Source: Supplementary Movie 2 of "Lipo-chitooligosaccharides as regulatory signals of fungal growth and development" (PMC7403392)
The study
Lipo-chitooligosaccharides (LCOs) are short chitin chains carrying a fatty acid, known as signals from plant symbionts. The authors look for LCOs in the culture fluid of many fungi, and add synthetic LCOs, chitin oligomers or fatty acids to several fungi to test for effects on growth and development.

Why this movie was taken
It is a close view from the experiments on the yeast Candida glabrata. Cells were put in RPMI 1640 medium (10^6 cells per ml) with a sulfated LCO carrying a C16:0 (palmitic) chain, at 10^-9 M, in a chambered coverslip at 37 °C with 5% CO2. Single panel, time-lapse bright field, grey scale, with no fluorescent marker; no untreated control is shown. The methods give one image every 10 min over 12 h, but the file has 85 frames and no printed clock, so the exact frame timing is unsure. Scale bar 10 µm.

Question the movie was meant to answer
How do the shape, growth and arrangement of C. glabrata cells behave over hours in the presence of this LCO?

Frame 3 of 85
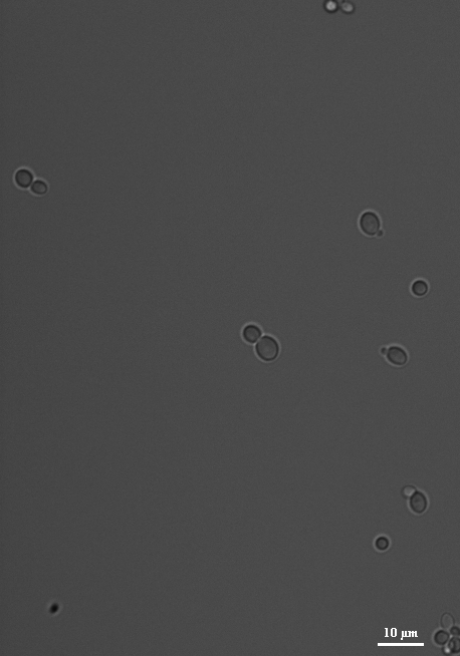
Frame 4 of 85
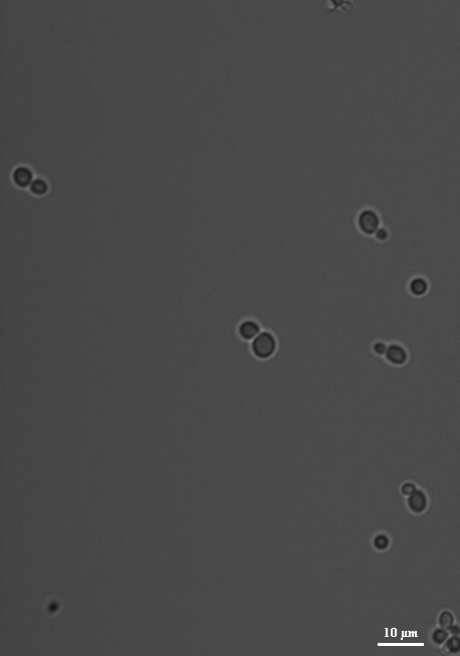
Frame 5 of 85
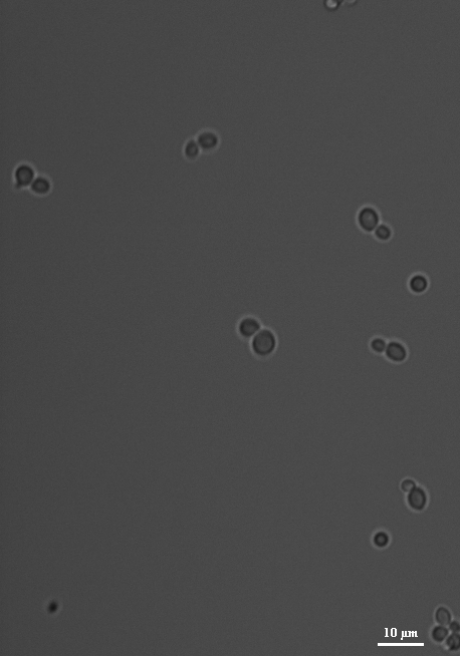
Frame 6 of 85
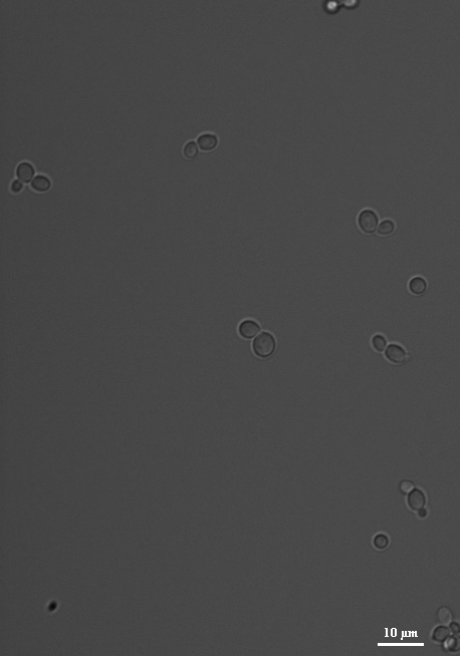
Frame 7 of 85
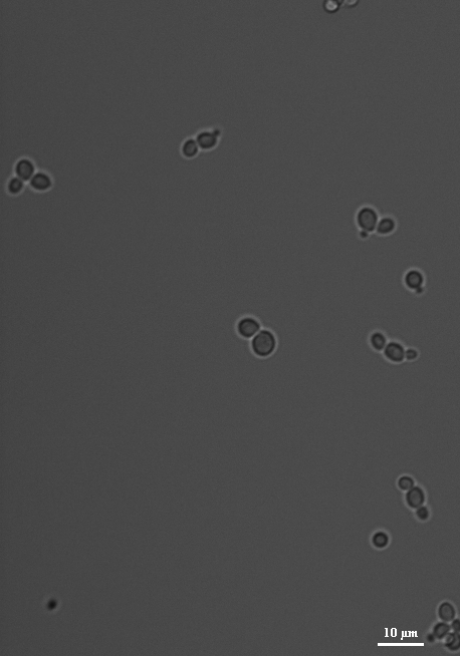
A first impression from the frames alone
The line that elongates was already unusual when it arrived, before a long LCO exposure in view. Seen: at frame 3 the larger cell of this pair is already among the biggest in the field. The pair stays unbudded through frame 10 while other founders bud at once and re-bud. Inference: the elongated cell came from a pre-existing large, slow-cycling state (higher ploidy, old or stressed founder, mitochondrial defect, or another strain), so the LCO may act on a predisposed subpopulation or not be the cause. The time in LCO before imaging is not known, so early induction is not excluded.

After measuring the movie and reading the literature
Elongating yeast family was slow from first sight
The one yeast family seen to grow a long filament here was already large and barely dividing when it landed in view, but in a second movie the filament came from one of the smallest cells, so large starting size is not a general sign, and whether the slowness came before the added signal is untested.

No untreated movie exists and no cell was followed before LCO, so whether this family was predisposed cannot be tested here. What can be tested is whether it looked unusual on arrival, and whether that repeats.

It did look unusual. At frame 3 the larger cell of the pair measured 21.5 µm2, the biggest of seven founder cells outlined; the rest were 6.7-17.7. The lead is modest: a cell landing in the same frame was nearly as large by one mask, budded at once and built a normal colony. Tempo separates the pair better. Normal mothers bud every three to four frames; the large cell makes no new bud to frame 85 and its partner makes one, at frame 12.

The lineage needs correcting. The filament is not a direct bud of the large cell. The partner was of ordinary size (12 µm2) and still growing. Its one bud swelled for about 26 frames to 41 µm2, then at frame 38 made the bud that elongated. Two normal daughters budded about seven frames after emerging.

Movie 1, with another LCO, is the comparison. The arrowed pseudohypha traces to a founder of 4.0 µm2, second smallest of 19 cells and last of seven single founders to bud. Its daughter swelled and made an elongated bud 25 frames after emerging. So in 2 of 2 clear filaments there is a slow family, a swollen daughter and a late elongated bud; in 1 of 2 the founder was large.

Several results count against a simple rule. One small late founder in each movie gave normal yeast. One swollen daughter in Movie 1 returned to ordinary budding. A third, short elongated bud came from a family founded by an ordinary-sized pair that was not the last to bud. Two chosen fields leave chance open.

Predisposition is thus only partly supported, and its size version fails. Untreated wells gave no pseudohyphae and counts rise with dose, so LCO matters at the population level; early induction before frame 1 remains a strong rival.

For the large arrested cell an ordinary account exists: C. glabrata enlarges and slows with replicative age, and senescent cells may arrest as pseudohyphae (PMC5440053). That does not fit Movie 1's tiny founder. Ploidy, respiration and strain identity are untested. The source paper, in Fig. 4, text, methods and supplements read, counts pseudohyphae per well and traces no families.

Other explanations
1. LCO or early settling stress slows and swells sensitive cells within minutes to hours. For: dose response, zero in controls; all swelling of G is after exposure. Against: M is already large and static when first seen, though earlier LCO time is unknown. About 0.35.
2. Chance: a slow founder happens to be in each chosen field. n is 2 clear filaments, with counter-cases in both movies. About 0.25.
3. What made the family slow, if it was slow beforehand (sub-cases, all untested here):
 a. Replicative age. For: C. glabrata enlarges with each division, slows from 45-50 min to 90-240 min, and may arrest as pseudohyphae (PMC5440053); M is large and arrested. Against: Movie 1's founder was tiny, and the elongated cell is a descendant. About 0.35 for M alone, under 0.1 as the general rule.
 b. Higher ploidy or failed division. For: large M, giant G. Against: Movie 1 starts small; no DNA stain. About 0.15.
 c. Mitochondrial defect, or another strain. Fits slow cycling; no marker. About 0.1 each.

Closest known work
PMC5440053 (opened, passages read) is nearest: ageing C. glabrata cells grow larger and slower, and senescent cells arrest as pseudohyphae, in a budded state or unbudded. Same: a large, slow, arrested cell and pseudohyphae in this species, without LCO. Differs, and left as new: the elongated cell is a descendant (bud of a swollen daughter) rather than the arrested cell, and in Movie 1 the line starts from a very small cell; n = 2.
PMC7067593 (not opened, abstract only): genotoxic stress triggers pseudohyphae in C. auris through the S-phase checkpoint; similar link of cycle trouble and elongation, other species and trigger.
PMC3958355 (not opened, abstract only): fluconazole gives three-cell 'trimeras' in C. albicans; resembles the trio in arrangement only.
PMC4214790 (not opened, abstract opening only): altered C. glabrata morphology after long passage in macrophages; heritable, not a rare family.
PMC7403392 (source, opened).

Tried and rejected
Large founder size as predictor: fails in Movie 1 (founder 4.0 µm2, range 3.9-15.9, 19 cells), and a near-equal large founder in Movie 2 grew normally. Late first bud as sufficient: fails, 2 counter-cases (x381,y542 in Movie 2; x982,y437 in Movie 1, 3.9 µm2, bud at frame 17-18). Swelling as sufficient: fails, the daughter of Movie 1 founder (432,205) outgrew its mother but budded by frame 26 into yeast or slightly oval cells. Slowness as always required: doubtful, since Movie 1's swollen cluster began as an ordinary pair (10.5 and 6.1 µm2) and 1 of its swollen cells made a short elongated bud from about frame 48-50. Outlines failed for Movie 1's swollen daughter (a check caught internal texture; a check was mis-seeded), so its size is by eye. Movie 2 outlines after about frame 50 also fail and are not used. Movie 3 cannot show lineage. Bud times were scored once, by eye, by one reader.

